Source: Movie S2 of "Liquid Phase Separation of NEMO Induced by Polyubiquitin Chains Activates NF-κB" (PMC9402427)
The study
NEMO is the regulatory subunit of the IκB kinase (IKK) complex. It has two ubiquitin-binding domains, NUB and the zinc finger (ZF). The authors examine how binding to polyubiquitin chains affects NEMO's behaviour in vitro and in cells.

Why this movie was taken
To compare intact NEMO with deletion mutants in living cells given TNFα (1 µg/ml). The cells are human colorectal carcinoma HCT116 lacking endogenous NEMO, expressing GFP-TRAF6 and reconstituted with mCherry-tagged NEMO. Four panels: FL (full length, top left), ΔNUB (top right), ΔZF (bottom left), ΔNUB-ZF (both domains removed, bottom right). The single cyan display is taken to be the mCherry-NEMO signal, though the caption does not state the channel. Spinning disk confocal, 60× oil objective, one image every 10 s for 30 min; the printed clock runs from 2.00 to 32.00 min, with zero probably TNFα addition (not stated). Scale bar 15 µm.

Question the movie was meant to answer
Does the distribution of NEMO within cells change over time after TNFα, and does it depend on either ubiquitin-binding domain?

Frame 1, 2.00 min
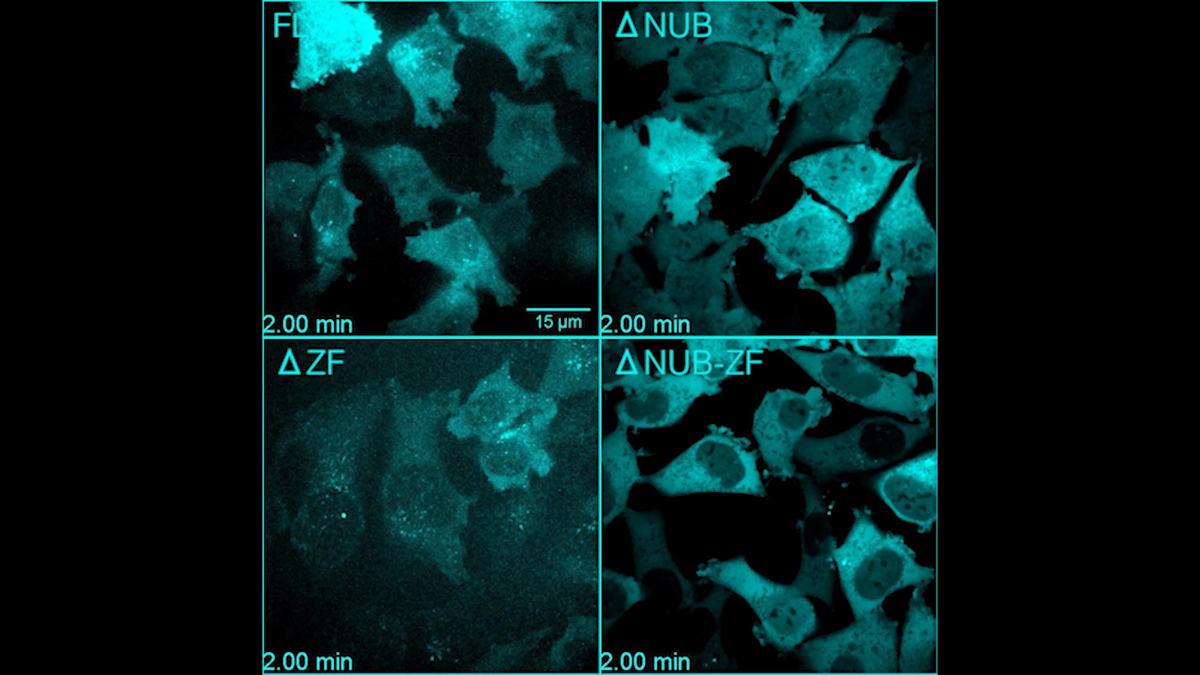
NEMO is the scaffold that holds the kinases IKKα and IKKβ together. In other work, TNFα binding to its receptor leads, within minutes, to assembly of K63-linked and linear ubiquitin chains on proteins such as RIPK1. NEMO grips these chains through NUB and ZF, bringing IKK close to its activator TAK1 and to other IKKs. Active IKK then marks IκBα for destruction, freeing NF-κB to enter the nucleus. Because chains and NEMO are both multivalent, binding could gather NEMO into local clusters; removing each domain tests which contacts are needed.

Two minutes in, NEMO is still mostly dispersed through the cytosol. Full-length NEMO is largely diffuse, with a few small foci and brighter patches, some near nuclei; one very bright cell is saturated and cannot be judged. ΔNUB is smooth and enters nuclei at roughly 0.6 to 0.9 of its cytoplasmic level, sparing dark bodies that are probably nucleoli. ΔNUB-ZF is smooth too, but lower in nuclei (about half the cytoplasmic level in most cells), and its cytoplasm is pitted where organelles probably exclude it. ΔZF cells are mostly dim and already carry perinuclear specks. These could be early NEMO clusters, but also mCherry in lysosomes or autofluorescence, more noticeable at low expression. With no pre-stimulus frame, existing foci cannot be credited to TNFα; new ones would be more telling.

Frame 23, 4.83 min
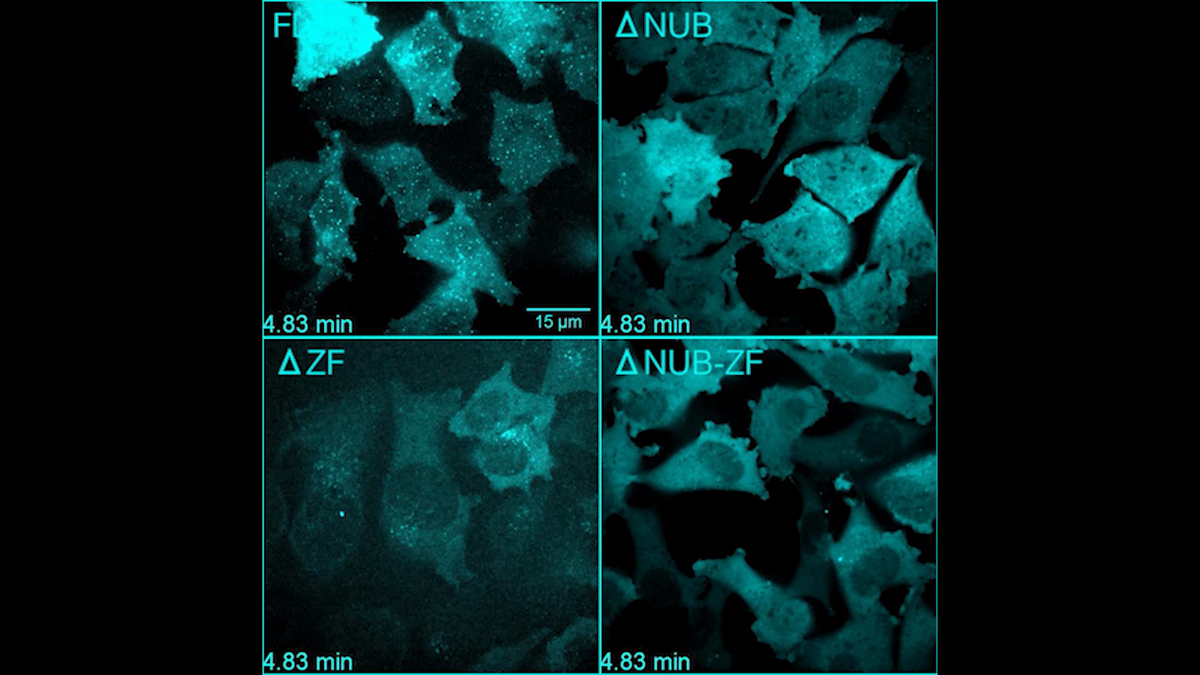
Full-length NEMO is now gathering into clusters. Foci are sparse until almost 3 min, multiply by about 3.3 min and keep brightening, so by 4.83 min nearly every cell that can be scored carries many separate puncta, even dim ones: about six times as many as at 2 min. Enough cytosolic NEMO remains that only a fraction has probably been recruited. This timing fits NEMO docking onto ubiquitin chains newly built at TNF receptor complexes, with many chain-NEMO contacts holding each cluster together. The scatter across whole cells could reflect sites at the plasma membrane, but one optical plane cannot show this.

No mutant shows a comparable burst, suggesting that NUB and ZF are both needed and neither suffices this early. The response of ΔNUB may not be zero: two of its dimmer cells gain a handful of faint foci, which could be weak docking through the remaining ZF or a slight focus change. In ΔZF, the perinuclear specks become fewer rather than multiplying, which favours lysosomes or autofluorescence over TNFα-induced clusters. ΔNUB-ZF nuclei and organelle pits blur through a focus shift, not NEMO relocation.

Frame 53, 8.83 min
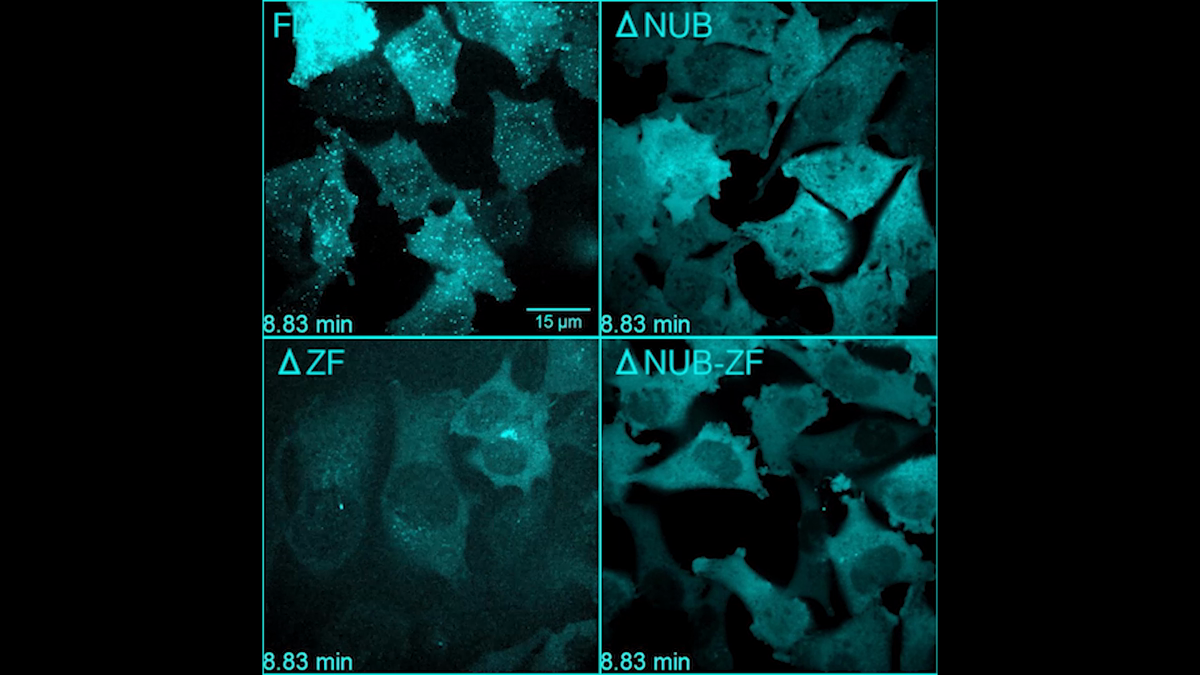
Full-length NEMO keeps building clusters, both by adding to those it has and by forming more. Between 4.83 and 8.83 min the number of detectable puncta rises by roughly 40%, levelling off after about 7 min, and many that can be followed become about a fifth brighter. Some of the apparent gain in number is faint clusters becoming bright enough to see. Each site is probably still gaining NEMO, as ubiquitin chains lengthen or branch and offer more docking places. The puncta hardly travel, shifting only about 0.2 µm in a minute, so long-range merging is an unlikely source of their growth. Such restraint suggests that clusters are anchored, perhaps to receptor complexes at the membrane, rather than drifting freely as droplets in the cytosol. They have not collapsed into a few large bodies, which fits many separate signalling sites. In other cells, TNFα-driven IKK activity typically peaks at around 10 min, so this timing is plausible, though kinase activity is not shown.

The mutants still do not match this response: ΔNUB is diffuse apart from the few faint foci in its dimmer cells, ΔNUB-ZF stays diffuse, and ΔZF has fewer perinuclear specks than before. A merely delayed response in single-domain mutants therefore becomes less likely.

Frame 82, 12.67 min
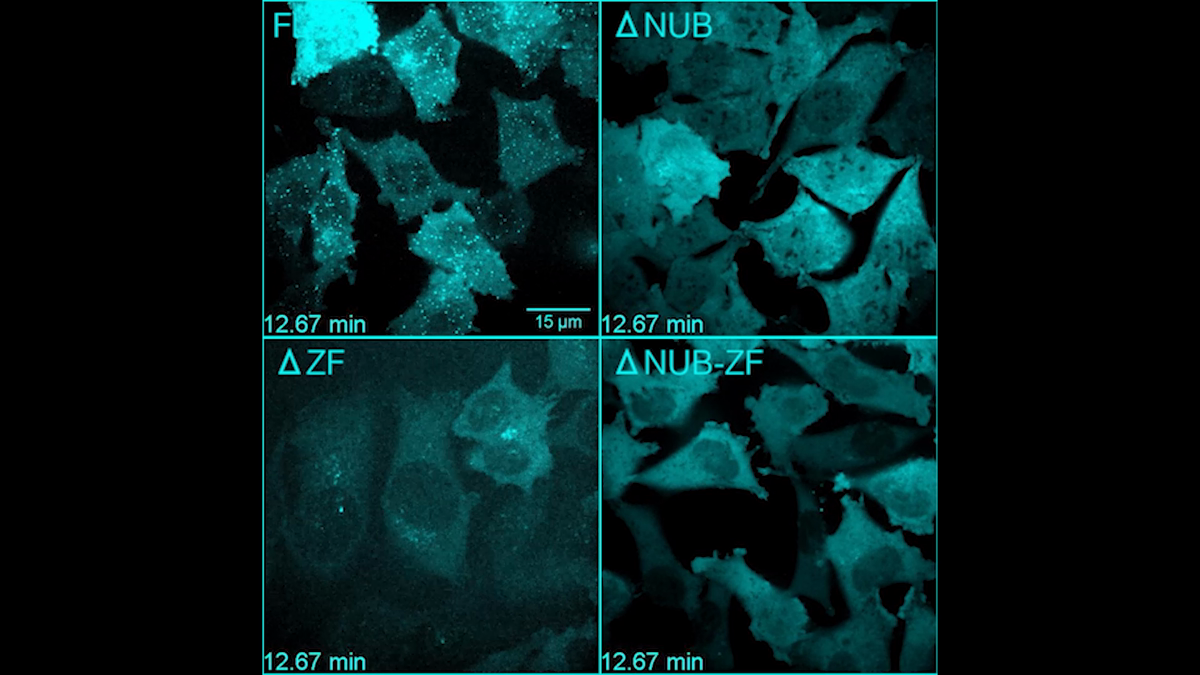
Full-length NEMO has stopped accumulating in clusters and is probably starting to leave some of them. Between 8.83 and 12.67 min, puncta become somewhat sparser and fainter in several of the moderate and dim cells, while brighter cells keep many sharp ones. The loss is gradual and uneven, unlike the burst of assembly near 3 min. Clusters probably persist only while ubiquitin chains are made faster than they are removed. In other work, deubiquitinases such as CYLD and A20 help restrain this pathway, and shedding or internalisation of receptors would also remove docking sites. Bleaching alone fits poorly, because the diffuse cytosolic NEMO dims little, but a small focus drift could hide some puncta.

ΔNUB and ΔNUB-ZF remain dispersed although their cell margins keep moving, so the cells are active but their NEMO is not clustering. In ΔZF, the bright perinuclear patch loosens into several specks without new foci spreading through the cell, which fits rearranging organelles such as lysosomes.

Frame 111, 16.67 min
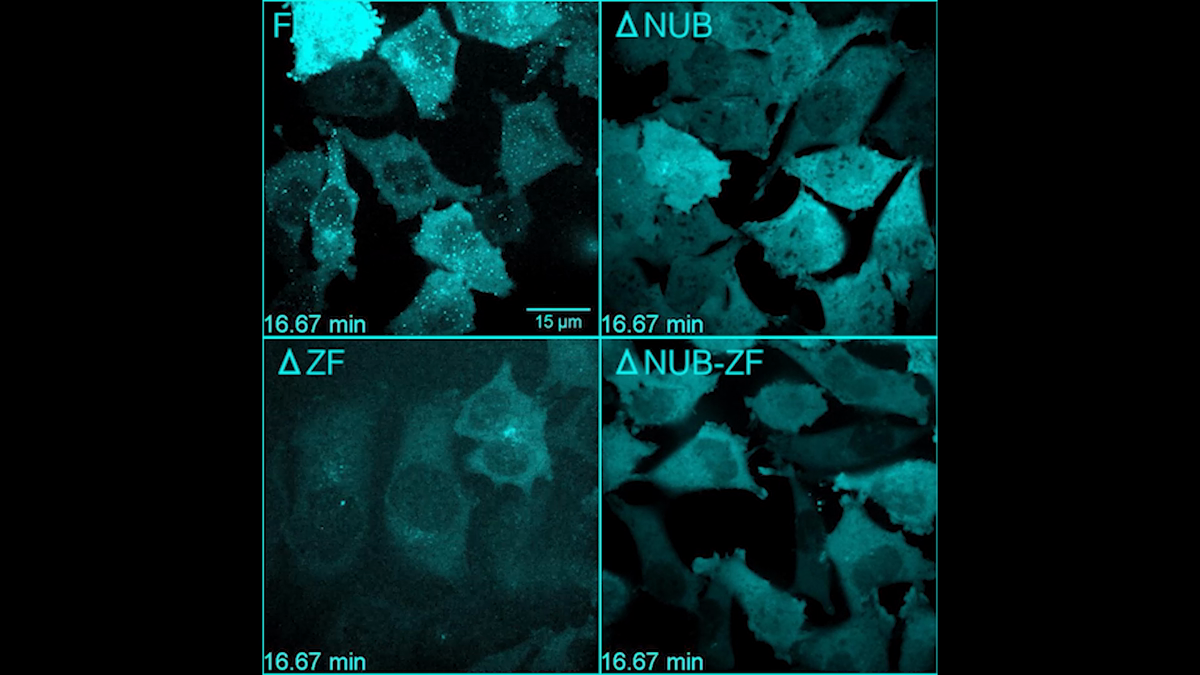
Full-length NEMO keeps leaving its clusters, slowly and unevenly. Between 12.67 and 16.67 min about a quarter of the detectable puncta are lost, and those that can still be followed dim by about a tenth. Several moderate and dim cells lose most, and the bright cells lose some too, while the narrow cell and its dim neighbour hold on to many sharp ones, so persistence does not simply follow NEMO level. NEMO released this way would rejoin the cytosolic pool, which stays bright. The slow decline fits ubiquitin chains being trimmed faster than they are rebuilt, with cells differing in how long they keep chains. Some full-length nuclei look more distinct, so a shift in focal plane could exaggerate the loss if many clusters lie near the lower membrane.

One ΔNUB-ZF cell pulls in its tail between 13.33 and about 14 min and becomes oval, yet its NEMO stays smooth, so concentrating the cytoplasm by retraction does not produce clusters. ΔNUB remains dispersed. ΔZF specks fade or stay perinuclear, with no delayed burst.

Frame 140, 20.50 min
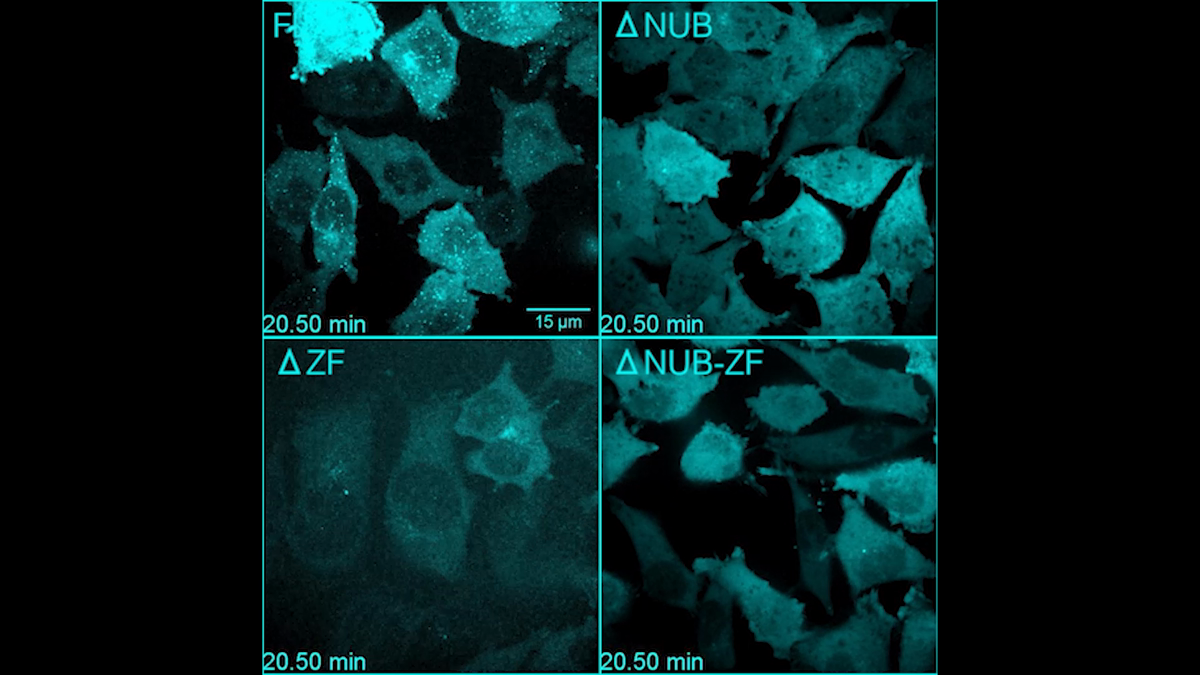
Full-length NEMO continues to return from clusters to a more even cytosolic distribution. Between 16.67 and 20.50 min, most moderate and dim cells lose most of their sharp puncta, leaving faint ones, while the narrow cell, its dim neighbour and some brighter cells retain a reduced set. Across the field roughly half of the puncta gained since 2 min are now gone. Cytosolic NEMO remains plentiful, so the decline probably reflects shrinking ubiquitin docking sites rather than a shortage of NEMO; internalised or disassembled receptor complexes could contribute. Nuclei change less in clarity than before, making focus drift a less complete explanation.

A second ΔNUB-ZF cell abruptly withdraws its tapered extensions between 19.17 and 19.83 min, then rounds up. Loss of adhesion under actomyosin tension probably drives this; early death or mitotic rounding cannot be settled here. Its NEMO brightens as the cell thickens but forms no scattered clusters, again arguing against simple crowding. ΔNUB remains dispersed, and ΔZF's perinuclear signal becomes more diffuse, with no late burst in either.

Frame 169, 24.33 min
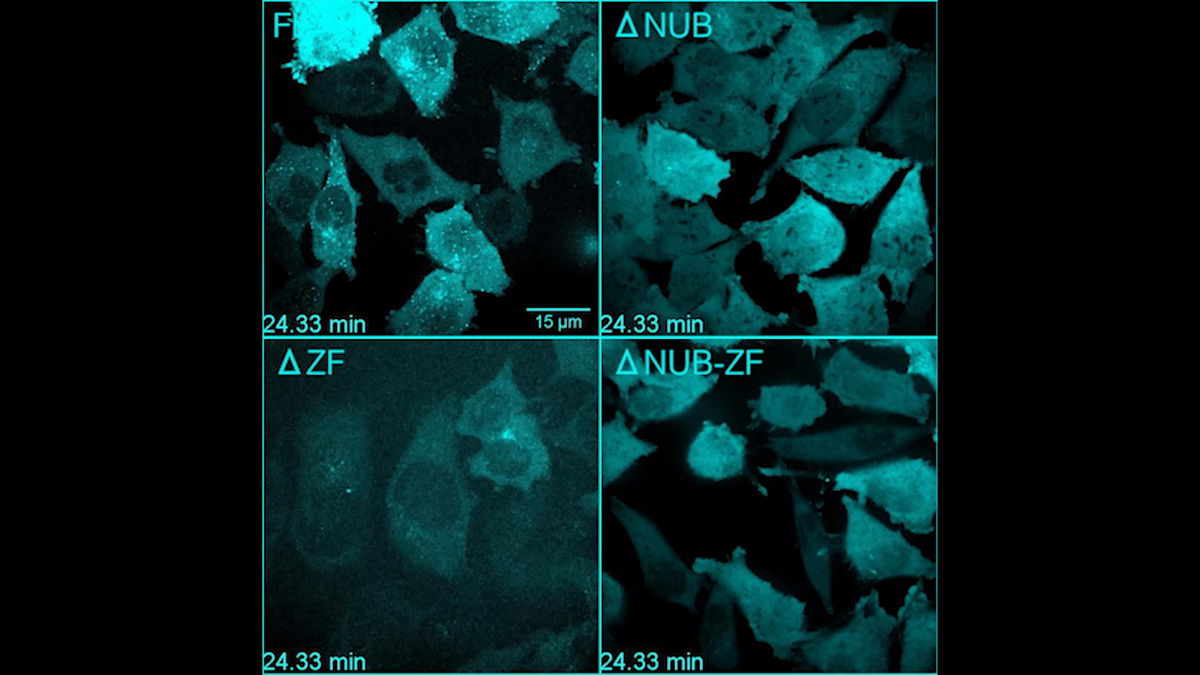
Full-length NEMO is now close to an even cytosolic distribution in most moderate and dim cells, where few, mostly faint puncta remain by 24.33 min. The narrow cell, its dim neighbour and some brighter cells keep a reduced set of sharp ones. The decline is slower than the assembly near 3 min, as expected if ubiquitin docking sites are gradually trimmed or internalised while a few are still maintained. Nuclei remain clearly outlined, so focus drift is unlikely to explain all of the loss.

A third ΔNUB-ZF cell withdraws one end between 23.00 and 24.33 min, while the rounded cell stays contracted with a knobbly margin and does not respread. NEMO remains smooth in both. TNFα can kill cells with defective NEMO, but 24 min is early, so ordinary adhesion turnover is at least as likely. In another ΔNUB-ZF cell, a few specks were already present near the nucleus, and a bright one appears to travel several micrometres in about a minute. Full-length puncta hardly move in that time, so these specks behave like transported organelles rather than anchored NEMO clusters. ΔNUB stays dispersed. ΔZF's perinuclear patch is compact again, so its earlier loosening was probably organelle movement rather than a lasting change.

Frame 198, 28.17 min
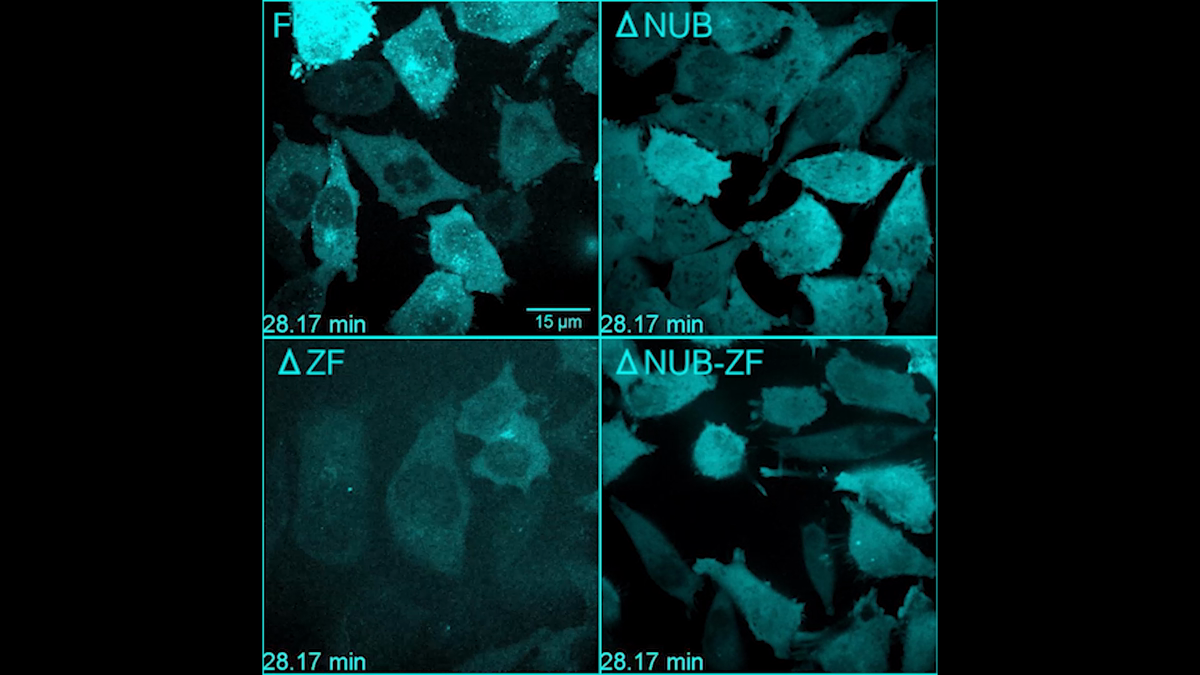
Full-length NEMO now leaves its clusters even in the brighter cells. Between 24.33 and 28.17 min about a third of the remaining puncta disappear, and several bright cells lose about a third to a half or more of theirs; the narrow cell's set thins as well. The moderate and dim cells already look nearly even. A minority of sites probably keep enough ubiquitin to bind NEMO, or have been internalised with it. The patches beside some nuclei also persist, but similar ones were there at 2 min, so they need not be TNFα-induced.

A slender, dim ΔNUB-ZF cell pulls in one end abruptly between about 25.50 and 25.83 min, and then stays short. The rounded cell loses its knobs by about 26 min and keeps a smoother, finely spiked margin. It neither fragments nor blebs more, which makes progressing apoptosis less likely, though it does not respread. Neither cell forms scattered NEMO clusters; the slender one carries a compact bright body that was there before it shortened.

ΔNUB cells draw apart at one gap, yet their NEMO remains dispersed. ΔZF specks fade or stay perinuclear, so neither single-domain mutant shows a late response.

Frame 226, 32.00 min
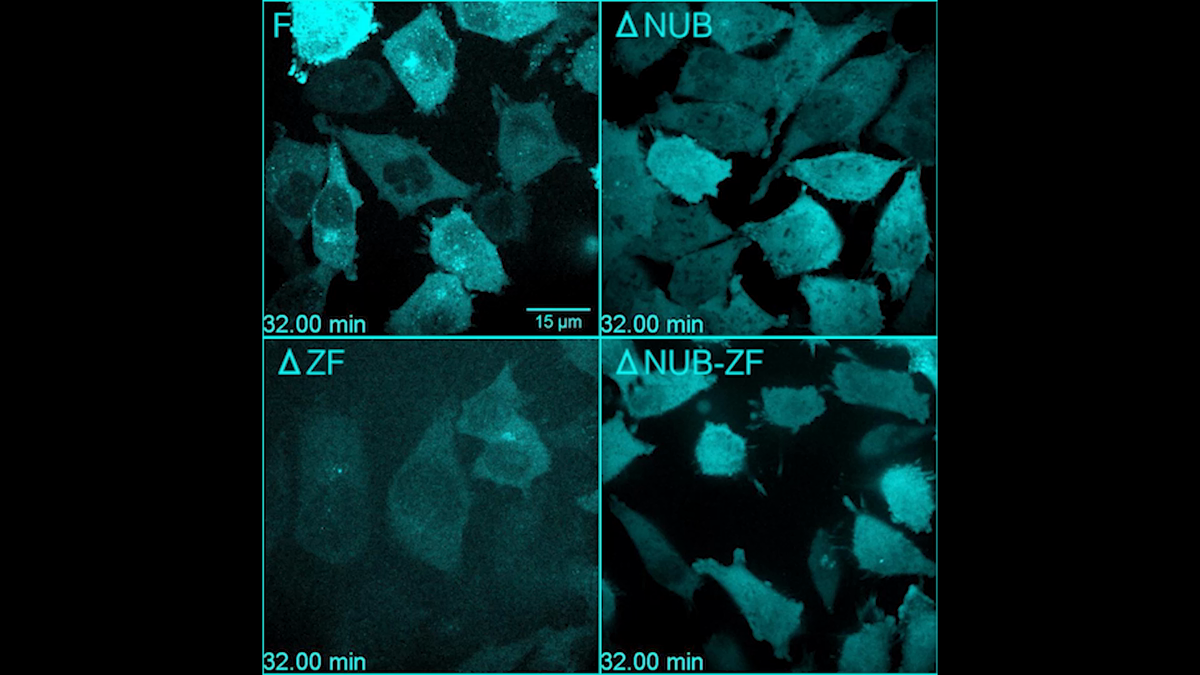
Full-length NEMO ends mostly cytosolic, with its clusters at a low, steady level. Their number hardly changes after 28.17 min, staying somewhat above that at 2 min, with faint puncta in moderate and dim cells and a few sharper ones in the narrow cell and some brighter cells. Compact patches beside some nuclei remain. The response was therefore transient, probably because ubiquitin docking sites were removed or internalised. ΔNUB stays dispersed and ΔZF has lost most of its original perinuclear specks, so in this movie strong clustering needs both domains.

In ΔNUB-ZF, a broad cell peels away from its neighbour between 28.17 and about 30.2 min, leaving thin strands across the gap. A long dim cell withdraws its extension between 30.67 and 31.33 min, then its bright neighbour, whose thin process is lost over the same interval, rounds up by 32.00 min. The sudden recoil fits adhesions failing under actomyosin tension. Repeated retractions in this field make ordinary adhesion turnover a less complete explanation; TNFα sensitivity or light stress is possible, but no untreated control is shown. The bright body in the slender cell that shortened earlier resolves into a few brighter specks. It was there long before, and stays in one place in the cell, so it is more likely an organelle than a NEMO response.

